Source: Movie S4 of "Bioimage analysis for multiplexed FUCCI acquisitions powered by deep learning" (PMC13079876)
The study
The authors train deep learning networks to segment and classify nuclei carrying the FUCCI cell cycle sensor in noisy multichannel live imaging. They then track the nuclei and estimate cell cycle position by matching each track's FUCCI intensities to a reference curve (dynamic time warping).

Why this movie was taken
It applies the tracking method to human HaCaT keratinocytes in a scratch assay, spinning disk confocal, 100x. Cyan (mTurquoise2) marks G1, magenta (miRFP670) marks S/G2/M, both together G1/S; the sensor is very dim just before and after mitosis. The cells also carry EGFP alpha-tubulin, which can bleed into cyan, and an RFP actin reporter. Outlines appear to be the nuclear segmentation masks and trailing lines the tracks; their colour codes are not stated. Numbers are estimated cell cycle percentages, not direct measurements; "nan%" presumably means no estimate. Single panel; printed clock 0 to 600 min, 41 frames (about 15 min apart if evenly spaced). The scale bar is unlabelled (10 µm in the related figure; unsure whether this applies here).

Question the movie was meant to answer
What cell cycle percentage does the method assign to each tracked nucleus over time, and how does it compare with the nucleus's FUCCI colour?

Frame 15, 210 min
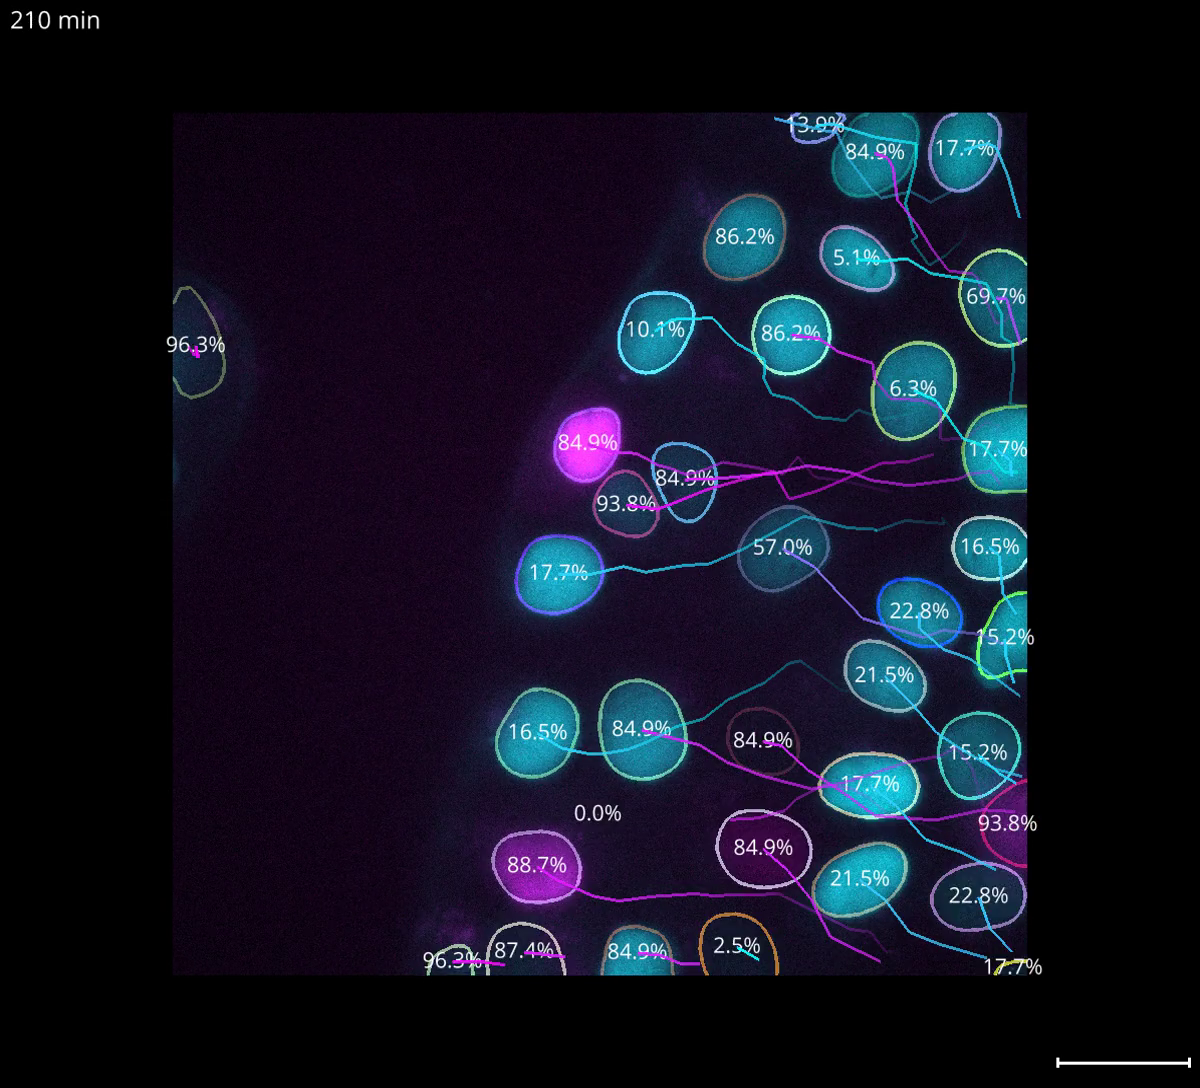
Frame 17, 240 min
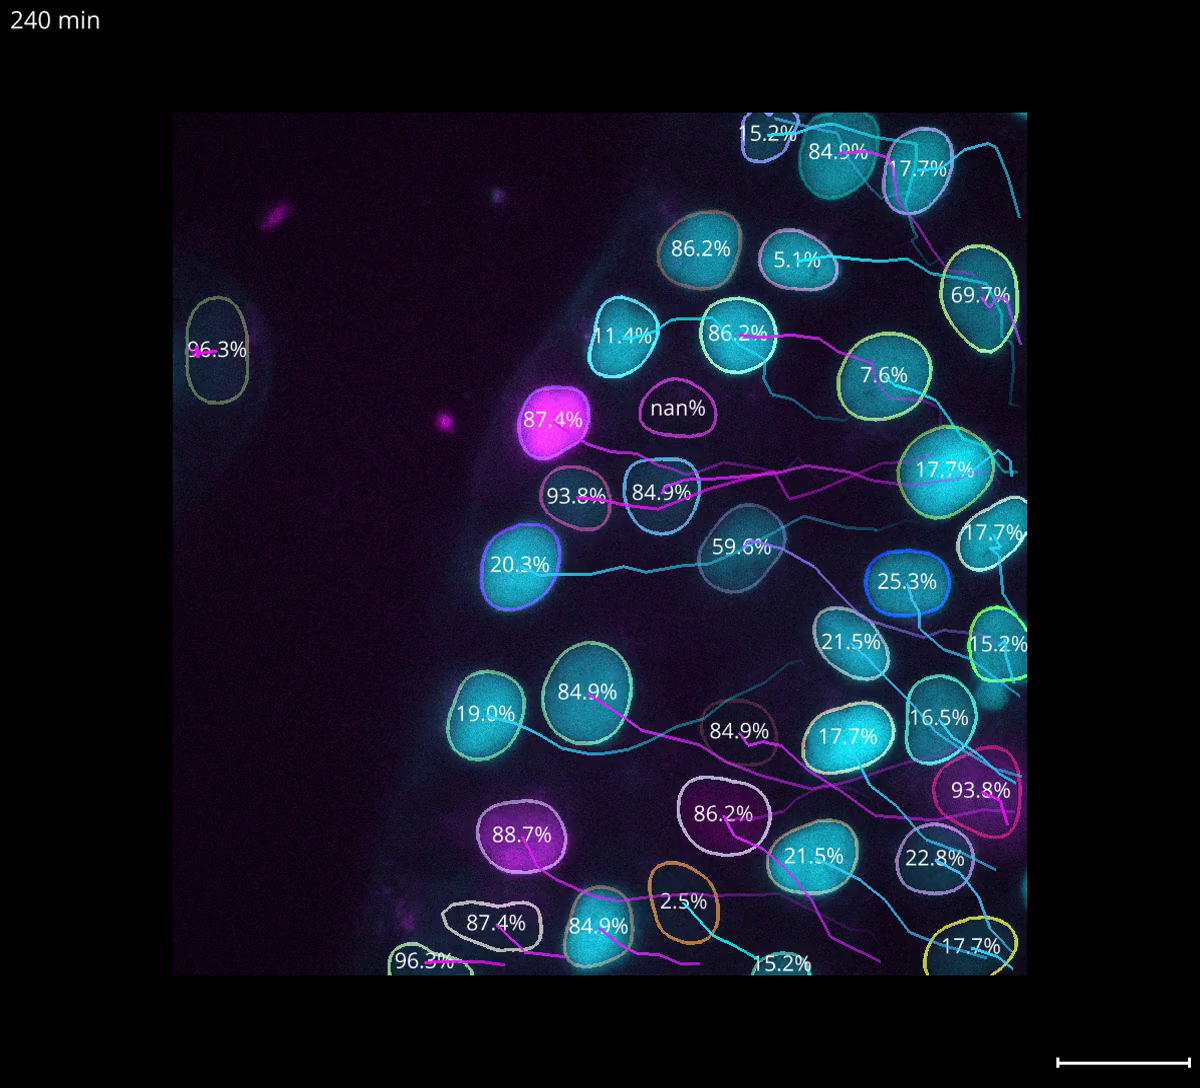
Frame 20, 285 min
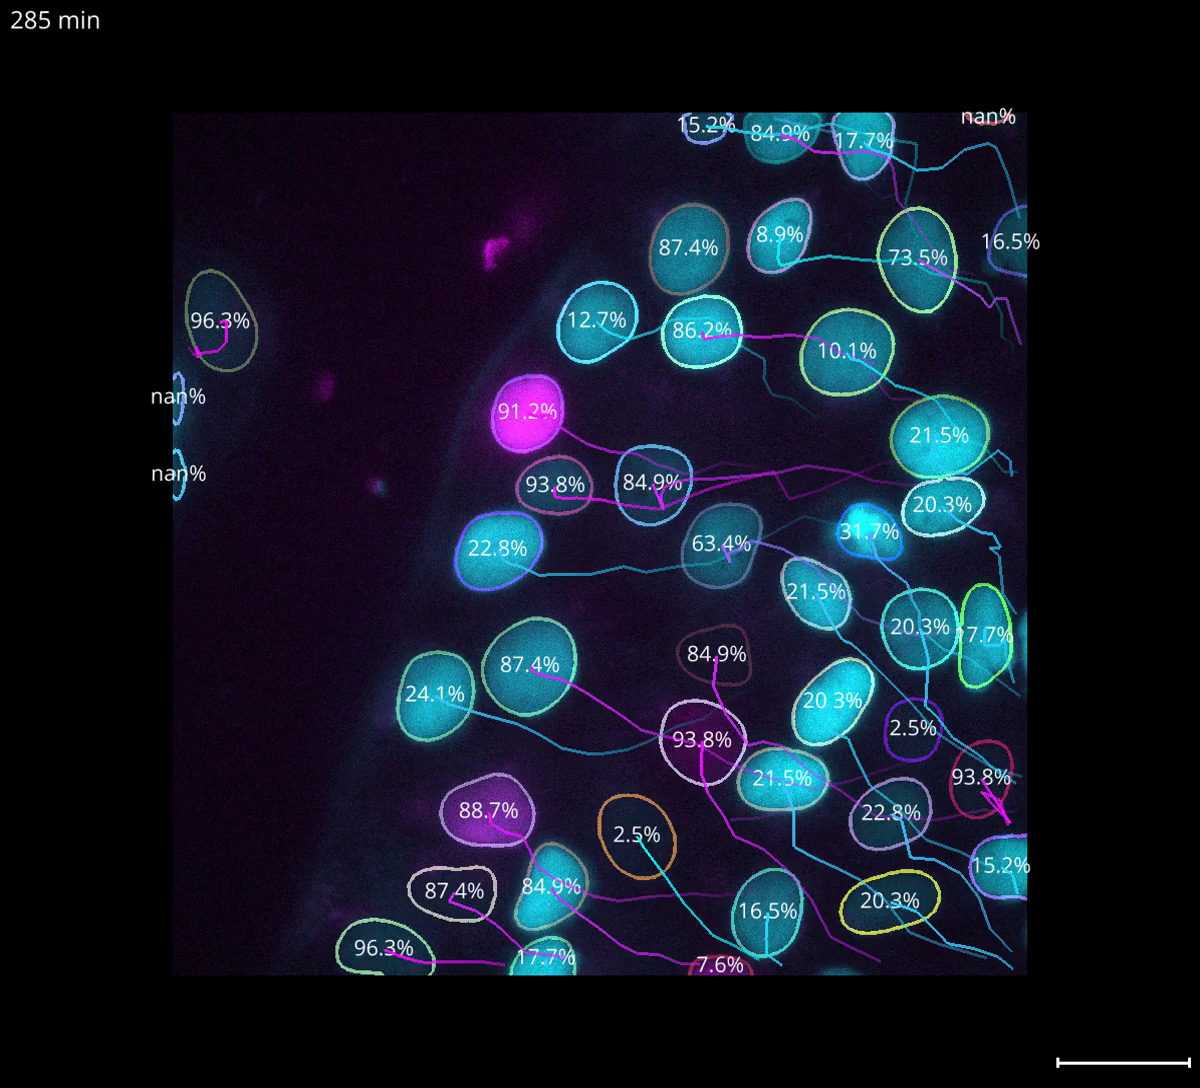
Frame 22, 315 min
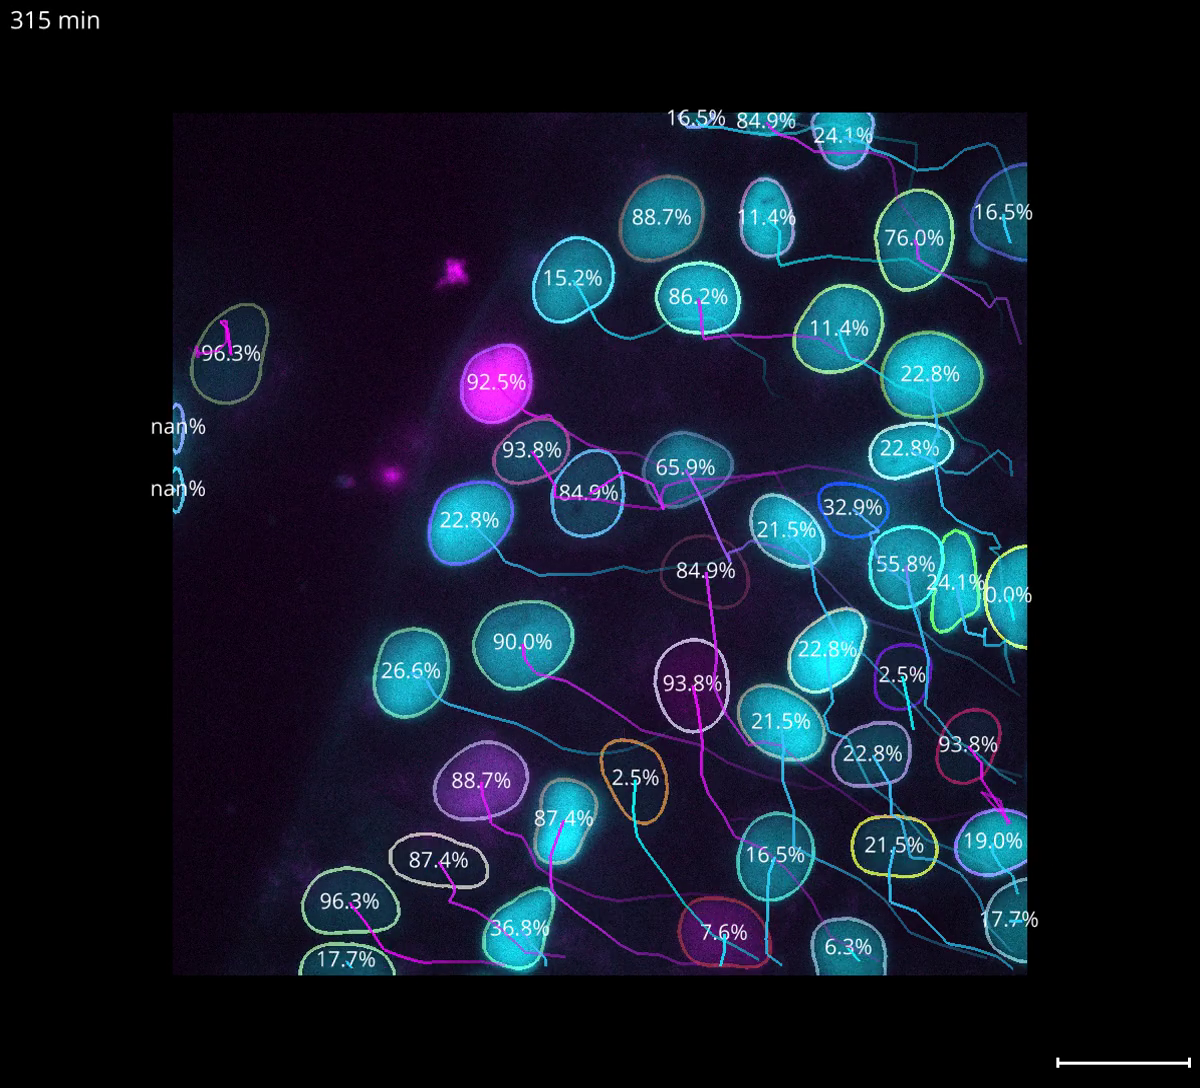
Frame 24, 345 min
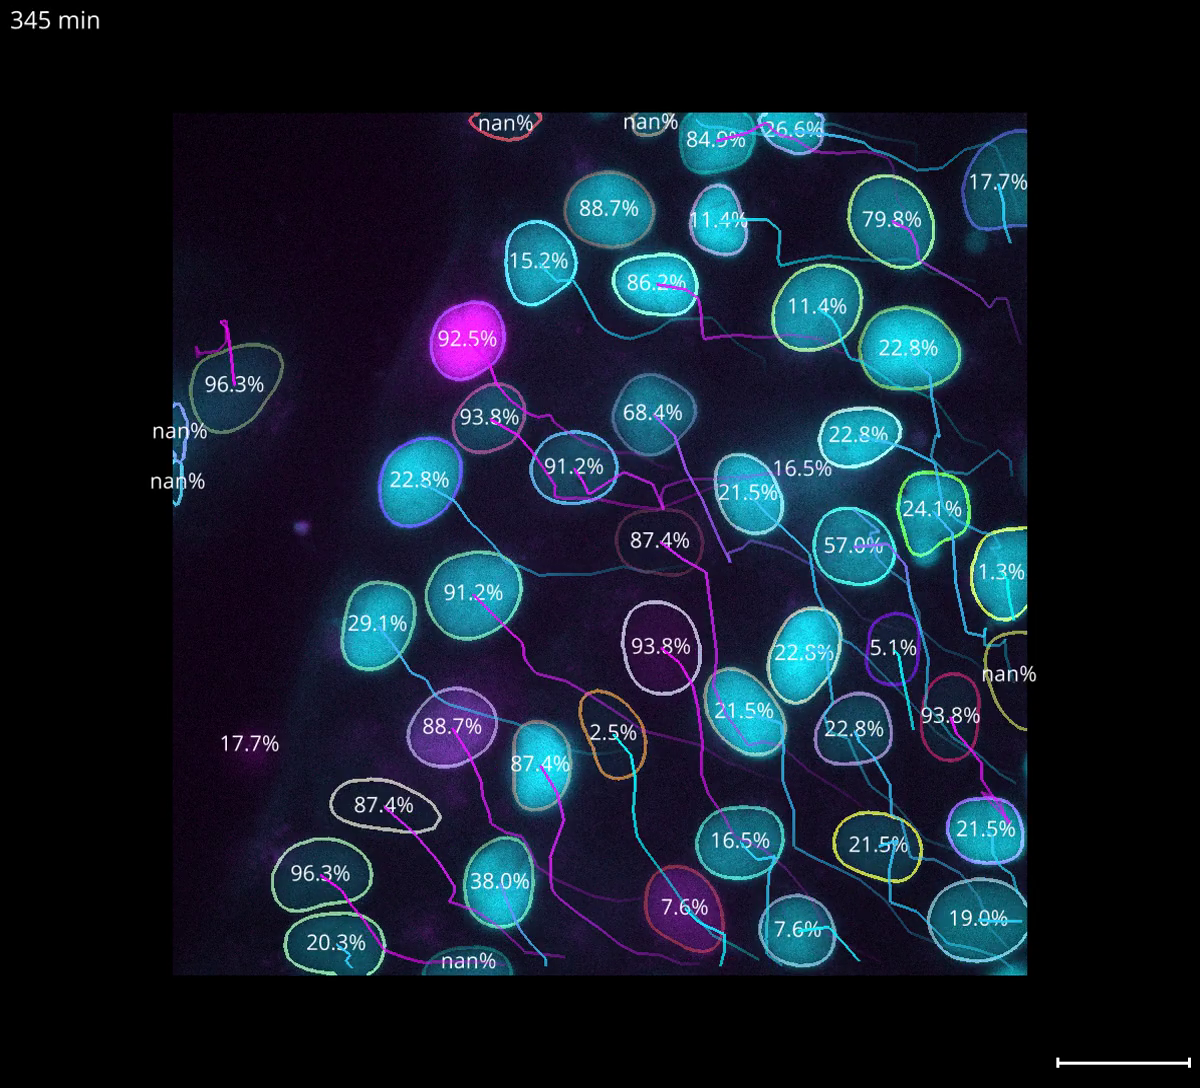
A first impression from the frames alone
Two more nuclei drift slowly from S/G2/M colour to a G1-like state without dividing. Both lose miRFP670 over hours and gain some mTurquoise2 without halving, and they fade at different times. The overlap state is therefore reached from the S/G2/M side, not by G1 cells entering S. Uniform bleaching fits poorly because the leader stays bright. Known routes include p53/p21-driven G2 exit and endocycling, and human keratinocytes can become polyploid. Applying these here is inference. If real, reporter overlap alone cannot be read as G1/S.

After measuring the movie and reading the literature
Three skin-cell nuclei fade without visible division
In one film of human skin cells closing a scratch, three nuclei lost most of their S/G2/M colour over about 1.3 to 2.5 hours and gained some resting-phase colour while staying whole and full-sized, whereas two dividing cells in a comparison film lost it within 15 minutes; leaving the cycle without dividing is the likeliest cause but was not tested directly.

What cannot be tested comes first. This is a display-scaled movie with no DNA content, cyclin, p21 or constitutive miRFP670 control. That three nuclei changed colour without visible division is seen; that they left the cell cycle, and why, is inferred.

A cell carrying a FUCCI sensor normally loses its S/G2/M colour abruptly at division and reappears as two small, dim nuclei. The first reader noticed two nuclei that faded slowly instead. Both are confirmed, and a third joins them: 3 of 6 magenta nuclei whose outcome could be followed. Of the other three, the leader stays magenta until it leaves, one probably divides and one possibly does.

The lower-flank nucleus (A) fell to half its magenta by 375 min, the second (B) by 480 min and the third (C) by 360 min; each took 75 to 150 min to go from 80% to 20%. Cyan rose in all three. None rounded or split, and A's outline did not shrink. A and B pass through a two-colour state on the falling-magenta side, as claimed; C goes nearly dark instead.

Timing argues against an imaging artefact. In frames 21-28 B stayed flat while A lost half and C five-sixths of its signal, and the leader stayed bright while losing cyan. In HT1080 movie S3, 2 of 2 followed divisions lost magenta within one 15-minute interval. Against my reading, A also declined early and gradually, its cyan began to rise before its steep fade, cyan increased across the field, the leader dimmed near the edge, and the in-field division is partly clipped by the border.

The best explanation is regulated destruction of the reporter without mitosis (about 60%). A reporter-specific change remains the main rival (25%). G2, polyploidy and endocycling are not shown. The suggested p53/p21 route is weak: HaCaT carry mutant TP53 (opening only) and RPE1 lacking p53 or p21 did not readily collapse from G2.

The source paper does not report this in the parts I read. It attributes late percentages on cyan HaCaT nuclei to failed warping in long G1. Figure 4b shows A magenta, purple, then cyan with its last 92.5% flagged wrong, though that nucleus has a real S/G2/M history. It also gives B as 95%, where the movie says 7.6-15%.

The nearest opened paper shows the same reporter behaviour after mitogen or CDK4/6 loss, with DNA content measured. Only the setting is new: three nuclei in one untreated scratch movie. For two of them, a single two-colour snapshot would have been misread as G1/S. This is a lead, not a result.

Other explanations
1) Reporter-specific change without cell-cycle exit (synthesis, biliverdin supply, photodamage, differentiation, silencing), about 25%. For: no independent marker; C and B start dim. Against: cyan gain in all 3; plateau then half-life under 1 h in B and C; L largely unaffected.
2) Missed division or tracking swap, about 5%. For: 15-min sampling, crowding; the 7.6% label does jump between nuclei at frames 2-3. Against: continuous outlines through intermediate colours, unchanged size.
3) Focus or leaving the plane, about 4%. Against: crisp outlines, cyan up while red falls.
4) Bleaching, exposure or display change as sole cause, about 3%. For: A's early gradual fall, field-wide cyan rise, L's late drop. Against: B flat while A loses half and C five-sixths in frames 21-28.
5) Residual magenta in already post-mitotic G1 cells, about 3%. Against: plateaus (B about 1.75 h, C about 2 h) before the loss.

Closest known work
Nearest opened: PMC10338338 (passages): MCF-10A losing mitogen/CDK4/6 signalling lose CDK2 activity, reactivate APC/C and enter a 4N G0-like state without mitosis (up to 15%). Same: live APC/C-reporter loss without division. Differs: drug or mitogen withdrawal, DNA content measured, not keratinocytes. What is left as new here: only the setting (untreated scratch-wounded HaCaT, 3 nuclei, one movie).
PMC12316910 (passages): FUCCI RPE1, G2 to tetraploid G1 collapse after DNA damage, p53/p21 dependent. Same colour path; differs: damage, wild-type p53.
PMC7370216 (passages) and PMC3004957 (passages): keratinocyte slippage, endoreplication, polyploidy with differentiation. Differs: no HaCaT scratch FUCCI in passages read.
PMC7617330 (passages): MDCK cells held in G2 by density divide on expansion; opposite outcome.
Openings only: PMC5418196, PMC6156224, PMC12871375 (G2 exit), PMC10887868 (HaCaT TP53).

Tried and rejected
Global bleaching or display change as sole cause (B flat while A and C fall). Focus loss (cyan rises, edges crisp). Tubulin bleed as sole cyan source (nuclear excess over cytoplasm grows), though part of the rise may follow the field-wide cyan increase. Sisters near A and B: none seen; a dark "nan%" nucleus left of B at about frame 25 appears while B is still at plateau, so it is not a sister. Two bright cyan shrinking nuclei (frames 19-20, 35-36) are unrelated and not resolved as mitosis or death. The first S3 script printed nothing; redone in a check, whose mask detects nothing after frame 36, so division times rest on the views in a check. E-daughter red values were noisy (27-65 raw; track lines or text overlap) and are not used as a quantitative control. My earlier wording "two to three hours or longer" was too long: the 80-to-20% fall takes 75-150 min.

